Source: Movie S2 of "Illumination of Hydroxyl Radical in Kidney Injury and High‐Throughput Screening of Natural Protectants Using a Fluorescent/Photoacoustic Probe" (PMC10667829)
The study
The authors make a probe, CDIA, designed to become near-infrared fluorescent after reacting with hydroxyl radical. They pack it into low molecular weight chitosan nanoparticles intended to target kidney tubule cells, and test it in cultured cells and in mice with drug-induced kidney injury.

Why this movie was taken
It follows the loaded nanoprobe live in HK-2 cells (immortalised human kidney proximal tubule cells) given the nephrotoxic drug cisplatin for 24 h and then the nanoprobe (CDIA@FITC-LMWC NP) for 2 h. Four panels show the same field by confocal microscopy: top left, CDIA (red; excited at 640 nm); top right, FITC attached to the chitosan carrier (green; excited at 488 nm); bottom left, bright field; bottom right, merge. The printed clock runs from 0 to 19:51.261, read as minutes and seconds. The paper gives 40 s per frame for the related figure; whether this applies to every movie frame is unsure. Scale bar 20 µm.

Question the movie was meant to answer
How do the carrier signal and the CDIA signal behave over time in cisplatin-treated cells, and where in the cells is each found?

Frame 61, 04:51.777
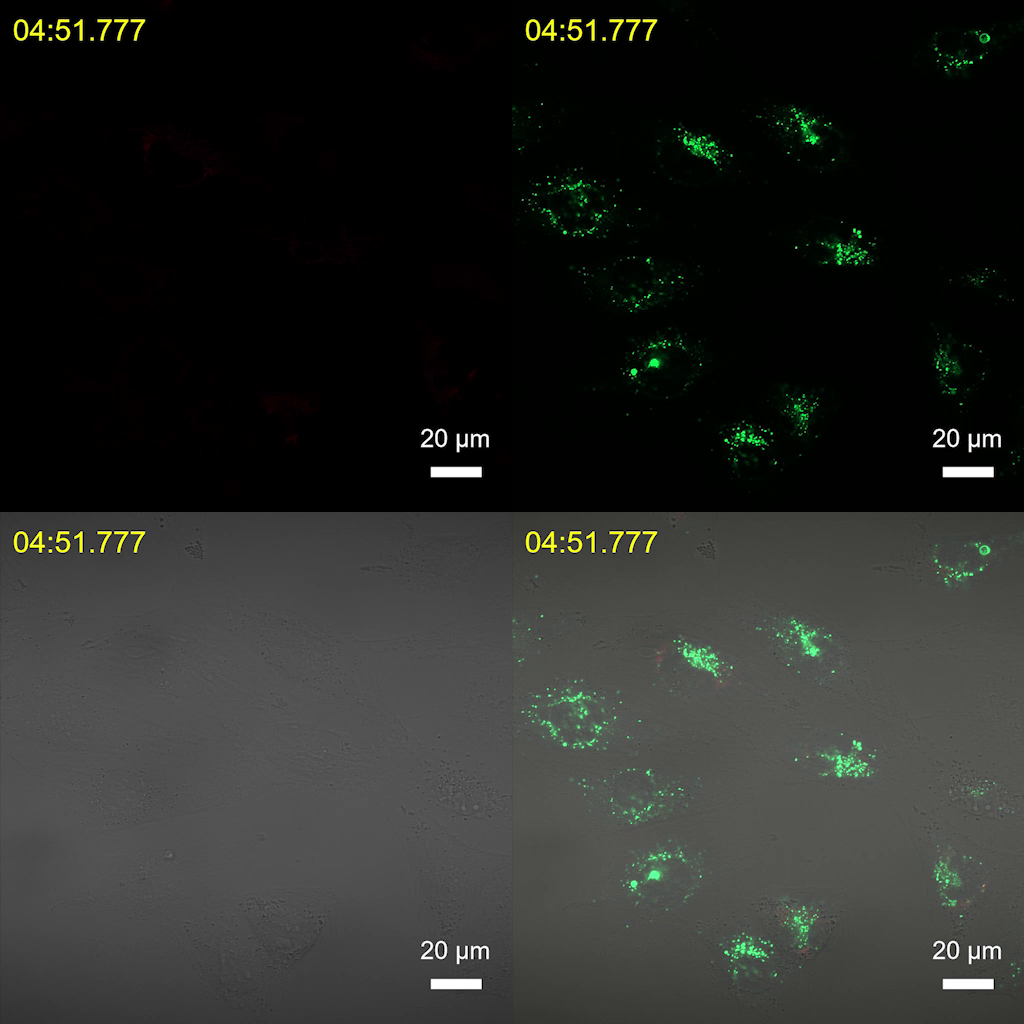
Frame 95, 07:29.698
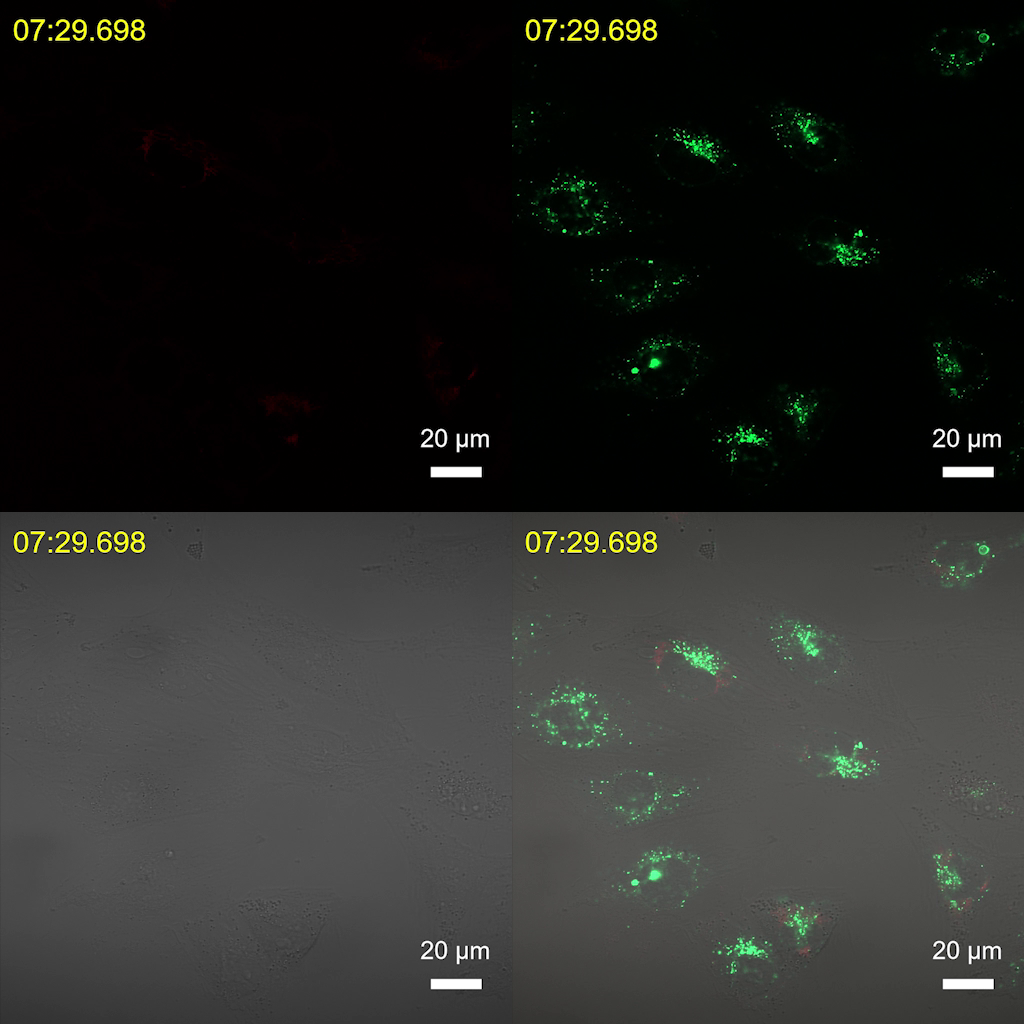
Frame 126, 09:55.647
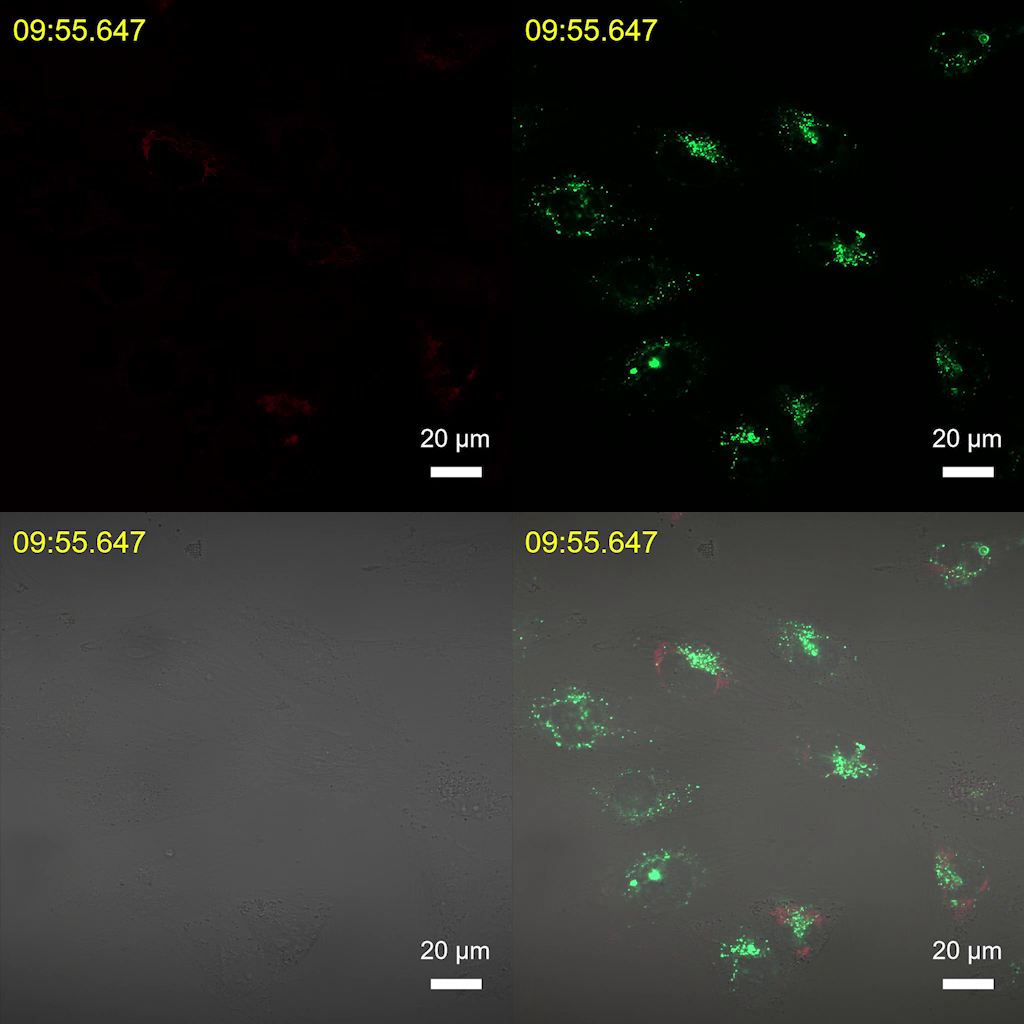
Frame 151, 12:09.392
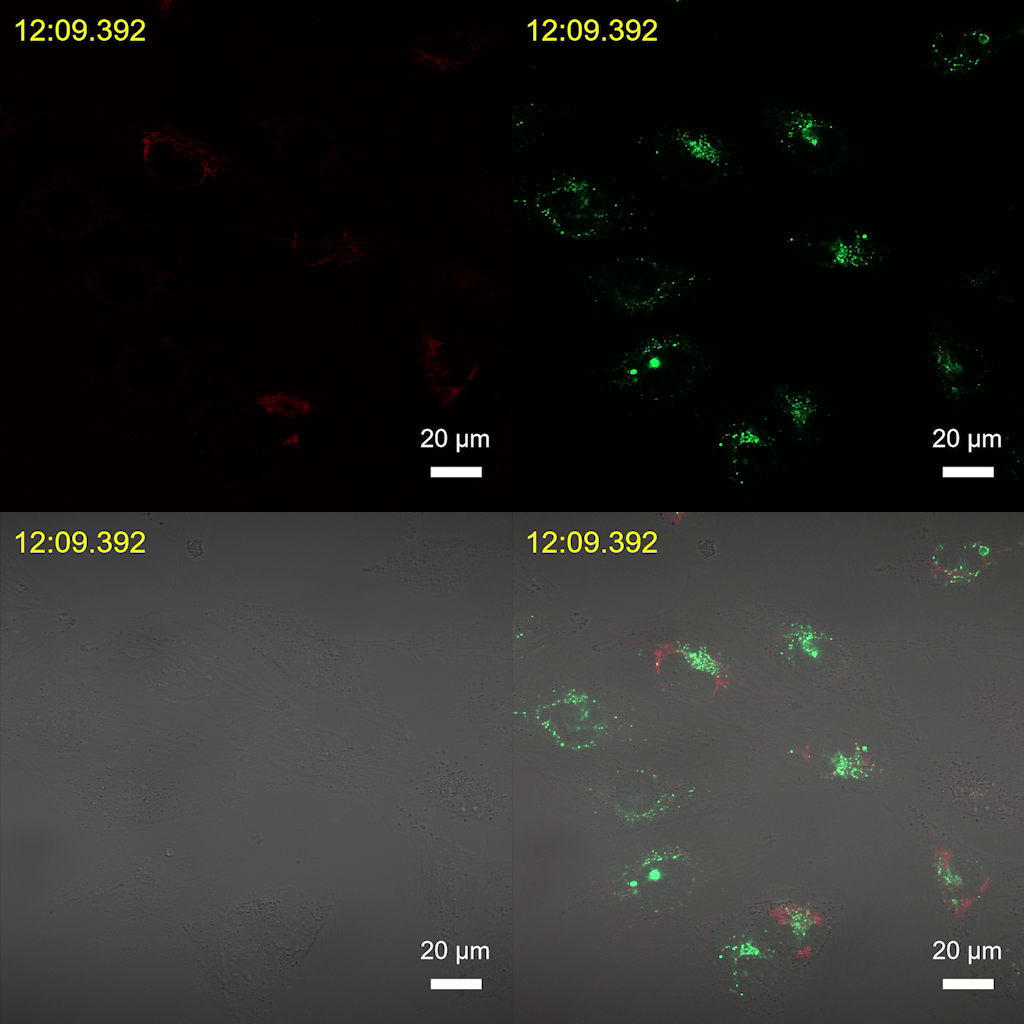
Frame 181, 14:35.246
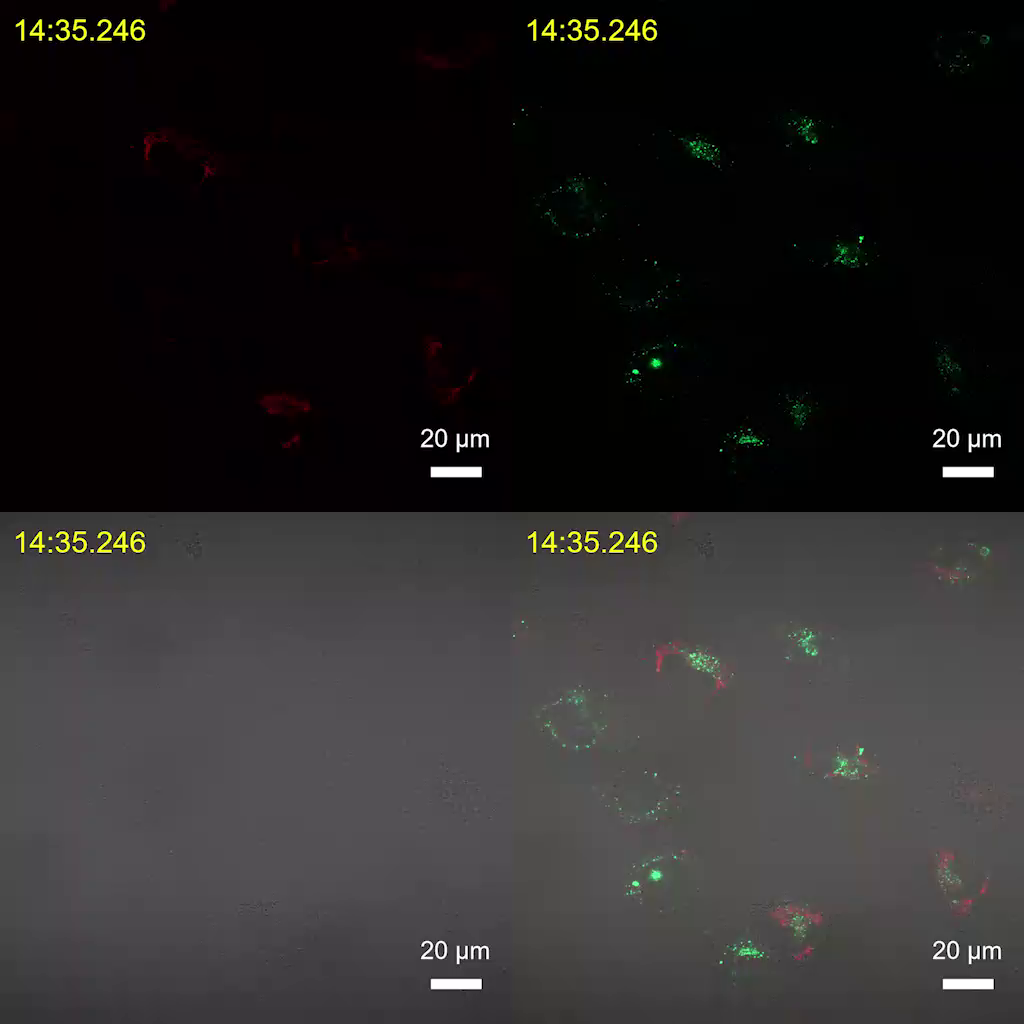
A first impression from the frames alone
Carrier load does not predict how much CDIA a cell shows. Seen: the heavily loaded left-hand cell and the cell with two large bodies stay among the weakest for CDIA, while moderately loaded cells become bright. Known: if each carrier delivers a similar dose and oxidant is plentiful, CDIA should increase with carrier load. Inference: something after uptake limits the signal, such as escape of dye, radical supply, antioxidant capacity or the amount of membrane that retains the product; alternatively dye entered independently of the carrier. Acid-dimmed FITC could also make load look wrong.

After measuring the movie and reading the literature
Carrier load does not predict probe brightness
In one field of ten drug-injured kidney cells, only two of the five cells holding most visible carrier were among the five whose radical-sensing dye became brightest, and those same five bright cells already led when imaging began.

Kidney tubule cells were given cisplatin, then chitosan particles carrying CDIA, a dye that should light up after meeting hydroxyl radical. Green marks the carrier, mostly in lysosomes; red marks reacted dye, mostly in mitochondria (paper). If visible carrier set the dose and oxidant were plentiful, greener cells should become redder.

The tests that would settle the cause could not be run: there is no pH-insensitive carrier label, total-dye measure, z-stack or second radical reporter.

What is seen is the absence of a match. Of the five greenest cells, two are among the five reddest, and 17 to 22 of 45 cell pairs are ordered alike. Rank correlations run from -0.42 to -0.04, and no single cell drives this. The same measurement recovers correlations where they should exist. Ten cells make a strong positive link unlikely, but a weak or moderate one remains possible.

The first reader's examples are half right. The left-hand cell is the greenest by most masks and 7th or 8th in red. The cell with two large green bodies is only average. Better contrasts are the upper-middle cell, loaded but dim, and the lower and right-edge cells, lightly loaded but bright.

One point came out of the checks. The five reddest cells at the end are, five of five, the reddest in the first eight frames. The later rise amplifies an existing order, although dim cells begin near the clipping floor. Free CDIA, with no carrier, also differs about threefold between 23 cells, and the paper's flow plots contain a dim minority with and without carrier.

These facts fit control by each cell's state, or dye entering apart from the counted carrier. They also fit FITC dimming in acid, poor sampling by one slice, or unequal release during loading. The movie cannot choose. Smaller cells tended to be redder, one of many tests, and Movie S1 does not support it.

The passages and figures opened contain no cell-by-cell comparison. Figure 3i-j follows four of the five brighter cells of this field. Figure 3h, a second field, shows a similar mismatch by eye in about five cells.

Uptake is already known to be an insufficient guide to delivery of lipid nanoparticles, carrier and cargo can separate, and dye can enter without its carrier. This is a small new example of a known kind. It cautions against reading one cell's brightness as radical level or dose without a calibrated second label.

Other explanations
1. FITC misreports load (acid dimming, quenching, single plane) and hides a moderate positive link: about 30%. For: lysosomal carrier, FITC dimmer in acid (established). Against: FITC ranks are stable (0.72-0.76) and later FITC windows give -0.13 to 0.04; this does not correct for pH.
2. Dye entered apart from counted carrier: about 20%, overlapping the best explanation. For: cropped edge cells with CDIA but little FITC; precedent PMC4355425. Against: particles reported stable at pH 7.4 and 6.8.
3. Cell shape or position: mask area against CDIA rho -0.66, p 0.04; x position 0.60, p 0.07, uncorrected for about twelve tests. Against: Movie S1 nuclear area tends the other way, 0.37, p 0.08.
4. Chance in ten cells with a true moderate correlation: not excluded.
5. Codec, focus or bleed-through: under 10%. FITC texture similar in dim and bright cells; early CDIA on large FITC bodies no brighter than nearby. Against this dismissal: red texture is lower in several dim cells, 0.43-0.50 in three against 0.82-1.10 in bright ones, which fits low signal but could include defocus.

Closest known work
Nearest opened: PMC8666849 (passages), mRNA lipid nanoparticles; total uptake is not a sufficient predictor of delivery. Same principle; differs in comparing formulations, and reports that uptake generally does correlate with efficacy. Left as new here: a ten-cell example for a chitosan radical nanoprobe, with CDIA rank already present at the start.
PMC12217163 (passages opened): only some damaged endosomes release RNA, and carrier lipid and cargo separate. Same: carrier does not stand for released cargo; differs: RNA, single endosomes.
PMC4355425 (passages opened): Nile Red reaches cells mainly by contact transfer, not particle uptake. Differs: polymer particles, no per-cell correlation or radical probe.
PMC8931977 (abstract only): uneven probe delivery confounds activatable probes.
PMC6538724 (abstract only): uneven nanoparticle uptake, no cargo signal.
PMC11784293: not available to open.

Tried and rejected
- FITC loss or fraction retained as predictor of the CDIA rise or level: rho -0.05 and -0.15.
- Per-cell half-times: unusable in dim cells.
- Area as full explanation: Movie S1 disagrees; FITC-CDIA given area still -0.19.
- Bleed-through from FITC bodies in early frames: none seen.
- A real negative correlation: not supported, p 0.26.
- 'Two-body cell is heavily loaded': mid-ranked.
- Light-triggered release: not testable.

